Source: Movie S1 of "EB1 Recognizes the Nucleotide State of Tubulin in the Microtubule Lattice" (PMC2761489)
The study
The authors use purified proteins, without cells, to study how human EB1, a protein associated with microtubule ends in cells, interacts with stabilised and growing microtubules. They use two-colour fluorescence microscopy of microtubules growing from short stabilised pieces (seeds) held on a coverslip.

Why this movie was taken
It is part of the basic description of EB1 on growing microtubules. Red: rhodamine-labelled seeds made with GMPCPP, a slowly hydrolysed GTP analogue, imaged by epifluorescence. Green: EB1-GFP (50 nM), imaged by TIRF, which lights up only a thin layer near the glass. Free porcine brain tubulin (24 µM) is unlabelled, so newly grown microtubule is not itself visible in either colour. The buffer contains an additional 60 mM KCl; growth assays were warmed to 35°C. Single panel, red and green overlaid, 45 µm × 31 µm. Images every 5 s, playback 50× real time; the file has 14 frames. No clock, scale bar or polarity label is seen in the supplied frames.

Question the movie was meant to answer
Where is EB1-GFP found relative to the seeds and the microtubules growing from them, and does its position change over time?

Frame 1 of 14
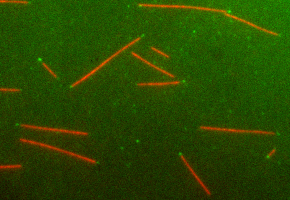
Each stabilised GMPCPP seed gives free tubulin a template to add to at both ends, usually faster at the plus end. Added GTP-tubulin hydrolyses its nucleotide after incorporation, so a growing end differs in chemistry and probably in structure from the older lattice behind it. In cells, EB1 concentrates at growing ends. With no other end-binding proteins added, this assay asks whether EB1 can find them by itself, and whether it stays with an end as it advances or stays on the lattice where it first bound.

Growth has probably already begun. Several seeds have a compact EB1-GFP spot beyond one tip, separated from it by a dark gap of up to roughly 0.7 µm. Unlabelled new microtubule probably fills that gap, with EB1 concentrated at its far end and too sparse behind to stand out. Other spots still abut their seeds, and the long diagonal seed has one at each end, so both of its ends may be growing. The seed lattice shows little EB1-GFP, so simply being microtubule polymer does not seem enough for strong binding here. The diffuse haze is probably mostly unbound EB1-GFP; isolated spots may be protein stuck to the glass. One frame cannot show movement or establish polarity.

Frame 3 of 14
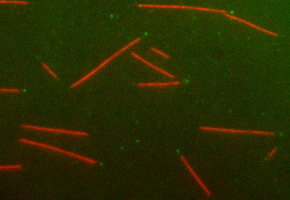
EB1-GFP is moving outward with the ends of growing microtubules. Over about 10 s, the spots beyond the diagonal seed's upper tip, the lower seed of the left-hand pair and the steep lower seed each advance roughly 0.5–0.6 µm, or about 3–4 µm/min, while the seeds stay put. A compact spot has also separated from the seed at the left edge. Two isolated spots between the seeds remain fixed, as expected for protein stuck to the glass, so the whole field is not drifting.

The gaps behind the moving spots lengthen without a bright trail, so EB1 does not accumulate on lattice the end has passed. Probably EB1 leaves as that lattice ages and fresh EB1 binds at the new end, though these images cannot show individual molecules exchanging.

EB1 weakens at other ends. Beyond the short left seed's upper tip it fades sharply yet still moves out by about 0.6 µm, so that end kept growing; fewer EB1 molecules or an end rising in the TIRF layer could dim it. At the diagonal seed's lower tip it fades while shifting only about 0.2 µm, so that end is growing slowly if at all. The whole field's dimming also makes weak spots harder to see.

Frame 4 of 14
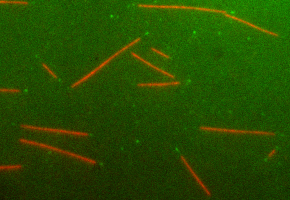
EB1-GFP keeps pace with the growing ends. In 5 s, the spots beyond the left-edge and steep lower seeds move about 0.25–0.3 µm farther out, close to the earlier 3–4 µm/min. Those on the long diagonal seed and the lower seed of the left-hand pair advance less, though such short steps are near the limit of measurement. Isolated spots stay fixed, and no bright trail appears behind the moving ones.

EB1 at the short left seed's lower end, faint until now, brightens and stands clear of the tip. It has moved out by only about 0.25 µm since the start, whereas the spot beyond the upper end has moved about 0.8 µm. The tiny right-hand seed also has a spot at each end. EB1 may therefore be following both ends of a microtubule, presumably plus and minus, and the short left seed's upper end is the better candidate for plus, although polarity is unmarked.

EB1-GFP haze brightens across the whole field, making weak spots easier to see; the seeds' shift in tint need not mean more EB1 binding.

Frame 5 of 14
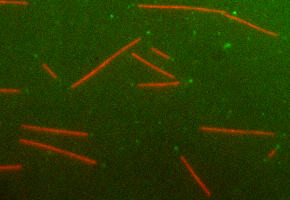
EB1-GFP continues to follow the ends as tubulin adds to them. In these 5 s, the spots beyond the long diagonal seed's upper tip, the steep lower seed and the nearly horizontal central seed each move about 0.2–0.3 µm outward, roughly 3 µm/min, and the lattice behind them stays largely unmarked. Signal strength at an end varies as it advances: the central seed's diffuse signal tightens into a bright spot, while the left-edge seed's spot dims. Changing EB1 occupancy or movement of a free end within the TIRF layer could explain this.

A faint spot also lies beyond the central seed's opposite end, about 1 µm out compared with 1.8 µm on the brighter side. That suggests EB1 at both ends with unequal growth, but start times and polarity are unknown.

The bright, elongated patch appearing away from any seed is probably an EB1-GFP aggregate or a drifting microtubule fragment. Some isolated spots fade in place, unlike the advancing ones.

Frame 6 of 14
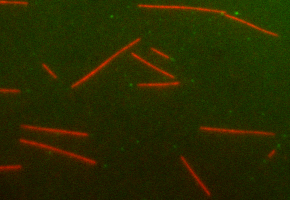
EB1-GFP is now seen advancing with both ends of the same microtubule. Beyond the central seed, the spot on the farther side moves out by about 0.25 µm while dimming, and the one at the opposite end moves about 0.2 µm while brightening. This strengthens the two-end reading: EB1 probably recognises a feature shared by growing plus and minus ends. One step cannot separate the ends, but over the last 15 s the farther one gained about 0.9 µm and the other about 0.45 µm, so the farther is probably plus.

EB1-GFP beyond the inner tip of the long upper seed also moves about 0.3 µm along that seed's line, so this microtubule is probably growing past its neighbour. A second spot sits on the long upper seed just inside that tip, in line with the neighbouring seed; it is probably the neighbour's own inner end growing the other way. Spots on the steep lower seed and the lower seed of the left-hand pair advance as before.

EB1-GFP is weak at the diagonal seed's upper end and around the short left seed, but with the whole field dimmer this does not show that growth stopped. The elongated patch has gone, which favours transient drifting material.

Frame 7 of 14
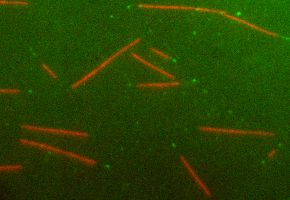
Growth continues, and EB1-GFP again marks the advancing ends. Beyond the left-edge seed, the short upper central seed, the steep lower seed and the lower seed of the left-hand pair, spots move outward by about 0.3–0.4 µm in 5 s, or roughly 4 µm/min, while isolated spots stay put. EB1 also reappears ahead of the diagonal seed's upper tip, slightly farther out, so its dimness earlier did not mean that growth had ended.

At the central seed, EB1 is now brighter at the farther end and fainter at the other, reversing the last frame, although both ends move outward about 0.2–0.25 µm. Spot brightness is therefore a poor guide to polarity or speed; binding fluctuations or an end moving in the TIRF layer could cause it.

Beyond the far tip of the long upper seed's neighbour, EB1-GFP forms an elongated streak, brightest at its leading end about 1.4 µm out. It may be weak binding along new lattice, or an end blurred by movement; one frame cannot decide.

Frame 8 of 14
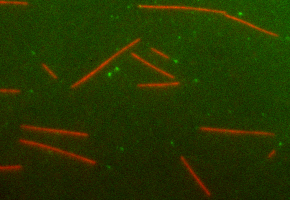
EB1-GFP keeps moving outward with growing ends, still leaving no lasting coat on the lattice behind. Beyond the short upper central seed, the left-edge seed and the farther side of the central seed, spots advance about 0.2–0.3 µm in 5 s. The steep lower seed's spot moves roughly 0.4 µm, though one step cannot establish faster growth.

Beyond the far tip of the long upper seed's neighbour, the streak has shrunk to a compact spot at its leading end. It was therefore transient: probably brief binding along the new lattice or movement of a free end during exposure, not stable coating.

EB1-GFP is no longer distinguishable at the central seed's opposite end or at the tiny right-hand seed's lower end, and is barely so at the diagonal seed's upper tip. Other spots dim while still advancing, so disappearance alone does not show that growth stopped or that the microtubule shortened. An end that did start to shorten would probably lose EB1 too, and unlabelled polymer would not reveal it.

Two bright spots appear between seeds, attached to no visible seed end. They are probably newly landed EB1-GFP aggregates or drifting microtubule fragments.

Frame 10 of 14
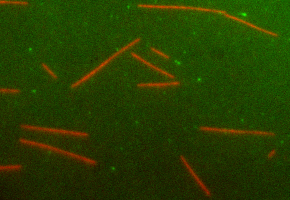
EB1-GFP is still tracking growth, now about 45 s into the series. Spots beyond the left-edge seed, the farther side of the central seed, the lower seed of the left-hand pair and the short left seed's upper end move outward 0.45–0.7 µm in 10 s, roughly 3–4 µm/min.

On the long upper seed, EB1 beyond the inner tip advances about 0.6 µm and now sits about 3 µm out. The spot some 1.6 µm beyond its outer tip has not moved since the first frame, so it is probably protein stuck to the glass and says nothing about that end's growth. A weaker spot did creep from that outer tip toward it in the first 20 s, so this end was growing too, but it can no longer be told apart from the fixed spot.

EB1 at the inner tip, and beyond the short upper central seed, is drawn out along the growth axis. A little EB1 may be lingering on recently added lattice, or the end may be moving during exposure.

The two bright spots between seeds left within 5 s, favouring drifting material over lasting attachment to the glass.

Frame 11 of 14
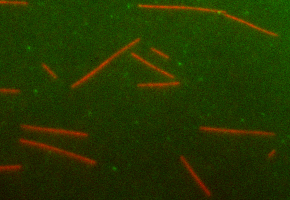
EB1-GFP moves with the growing ends for another 5 s. Spots beyond the left-edge seed, the lower seed of the left-hand pair and the short left seed's upper end advance about 0.2–0.3 µm, still near 3 µm/min. EB1 at the central seed's farther end dims sharply but shifts outward by a similar amount, so occupancy or height in the TIRF layer can change without growth stopping.

Beyond the short upper central seed, the drawn-out signal becomes a compact spot near its leading edge. Any EB1 on the lattice behind was therefore brief.

On the long upper seed, EB1 at the inner tip advances about 0.4–0.5 µm while dimming; the fixed spot beyond the outer tip again stays put.

The spot on this seed near the junction brightens. It has been there on and off for about 30 s and has crept away from the neighbouring seed by roughly 0.5 µm, about 1 µm/min, so it is probably EB1 on that neighbour's inner end, growing slowly across the long upper seed. The neighbour's far end grew at about 2 µm/min, so its slow inner end is probably minus.

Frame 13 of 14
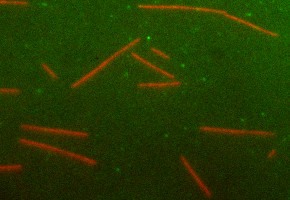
EB1-GFP keeps tracking growth at a nearly unchanged pace. Over 10 s, spots beyond the left-edge seed, the short upper central seed, the steep lower seed, the lower seed of the left-hand pair and the central seed's farther end each move outward about 0.4–0.6 µm, or 2.5–3.5 µm/min. Several now lie 3–4 µm from their seeds with little signal between, so EB1 binding remains confined to recently added polymer.

EB1 beyond the long upper seed's inner tip brightens again and advances about 0.4 µm. The spot near the junction is gone, so EB1 has left the neighbour's slow inner end, or that end has stopped, shortened or moved out of the TIRF layer. A weak spot lies over 3 µm along the long upper seed, at the same place as one seen about 30 s earlier. It is therefore separate from that end: probably a fixed site, such as a lattice defect or stuck protein.

EB1 at the short left seed's upper end fades almost to background, but what remains lies about 0.5 µm farther out, so growth there continued. The bright spot just off the diagonal seed's axis appears suddenly, suggesting newly landed material.

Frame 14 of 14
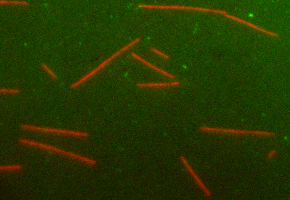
EB1-GFP is still at advancing ends as the series closes, about 65 s in. EB1 beyond the long upper seed's inner tip brightens and moves out about 0.3 µm, and EB1 beyond the short upper central and steep lower seeds advances similarly, near 4 µm/min, within the scatter of single steps. The lattice behind stays largely unmarked, and the weak spot on the long upper seed is no longer seen.

EB1 brightens again on the short left seed's line, about 4.2 µm beyond its upper end, confirming that this end had only dimmed. EB1 also brightens beyond the tiny right-hand seed's upper end, now about 2.5 µm out. At the central seed's farther end and the left-edge seed's end it is lost, but dimming has not reliably meant that growth ended.

The off-axis spot near the diagonal seed dims in place, favouring landed material. Overall, EB1 finds growing ends without other end-binding proteins. Continual exchange there is the likely mechanism, since EB1 turns over at growing ends in under a second in another purified system [PMC6398475], but this movie does not resolve it.

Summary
GMPCPP seeds template the addition of free GTP-tubulin. New tubulin hydrolyses its nucleotide after incorporation, so a growing end differs from older lattice. EB1-GFP reads that difference without other end-binding proteins.

At 0 s, compact EB1 spots abutted seed tips or lay just beyond them. Through about 65 s, most moved outward while the seeds stayed put. Beyond the long upper seed's inner tip, the short left seed's upper tip and the steep lower seed, EB1 travelled 3.3–4 µm in total, at a steady 3–3.7 µm/min. Farther than about 0.8 µm behind the spots, the new lattice carried only about 5% of their signal, apart from short-lived streaks. EB1 therefore did not stay where it first bound. It probably left ageing lattice while fresh EB1 bound at the new end, as expected from subsecond exchange elsewhere [PMC6398475], but single molecules are not resolved.

Several seeds carried EB1 at both ends, usually one fast and one slow, as expected of plus and minus ends. Signals often dimmed and recovered during growth. At some ends, including the tiny right-hand seed's lower end, EB1 was lost and not seen again. No shortening was seen, but a shortening end without EB1 would be invisible here. The fixed spot beyond the long upper seed's outer tip is probably stuck protein.

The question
EB1-GFP is found mainly at the growing ends of microtubule extensions, and its position changes: it advances with the ends as they grow. Frames 1, 5, 7, 11 and 14 show this clearly for the steep lower seed and the long upper seed's inner tip. Seeds and older lattice carry little EB1, apart from brief spots or streaks.

The movie answers part of the question less firmly. Frames 3–7 show EB1 advancing beyond both ends of the central and tiny right-hand seeds, and frames 1–9 beyond both ends of the short left seed, so tracking probably includes minus ends, but polarity is unmarked. Other seeds show it clearly at only one end. New microtubule is also unlabelled, so end position is inferred from EB1 itself.

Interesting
1. EB1 largely ignores GMPCPP seeds, although GMPCPP is often used to mimic GTP-tubulin. Salt is a likely reason: EB1 coats GMPCPP lattice without added salt and KCl drives it off [PMC6742484], and this buffer has an extra 60 mM. EB1 may also need a hydrolysis state that GMPCPP lacks, since it prefers GTPγS lattice [PMC6398475]. The weak binding is fairly sure; the balance of causes is not. Repeat with GMPCPP, GTPγS and GDP lattices over a range of KCl.

2. A microtubule's two ends usually grow unequally: about 2.9 and 1.0 µm/min on the short left seed, 2.9 and 1.4 on the diagonal seed, 3.4 and 2.0 on the central seed. The tiny right-hand seed is an exception, at about 2 µm/min each over frames 1–7. The fast–slow pattern is fairly sure; calling it plus and minus is an inference, and the exception is unexplained. Use polarity-marked seeds and labelled tubulin, with and without EB1.

3. EB1 at an end can dim and return while the end advances, as at the short left seed's upper end. The EB1-binding region may fluctuate with growth speed, which EB1 signal follows elsewhere [PMC6398475], or the end may move in the TIRF layer. Whole-field changes in haze add to this but do not explain ends that change differently in the same frame. The fluctuation is clear; its cause is open. Image labelled tubulin and EB1 together by TIRF, faster, with extensions tethered to the glass.

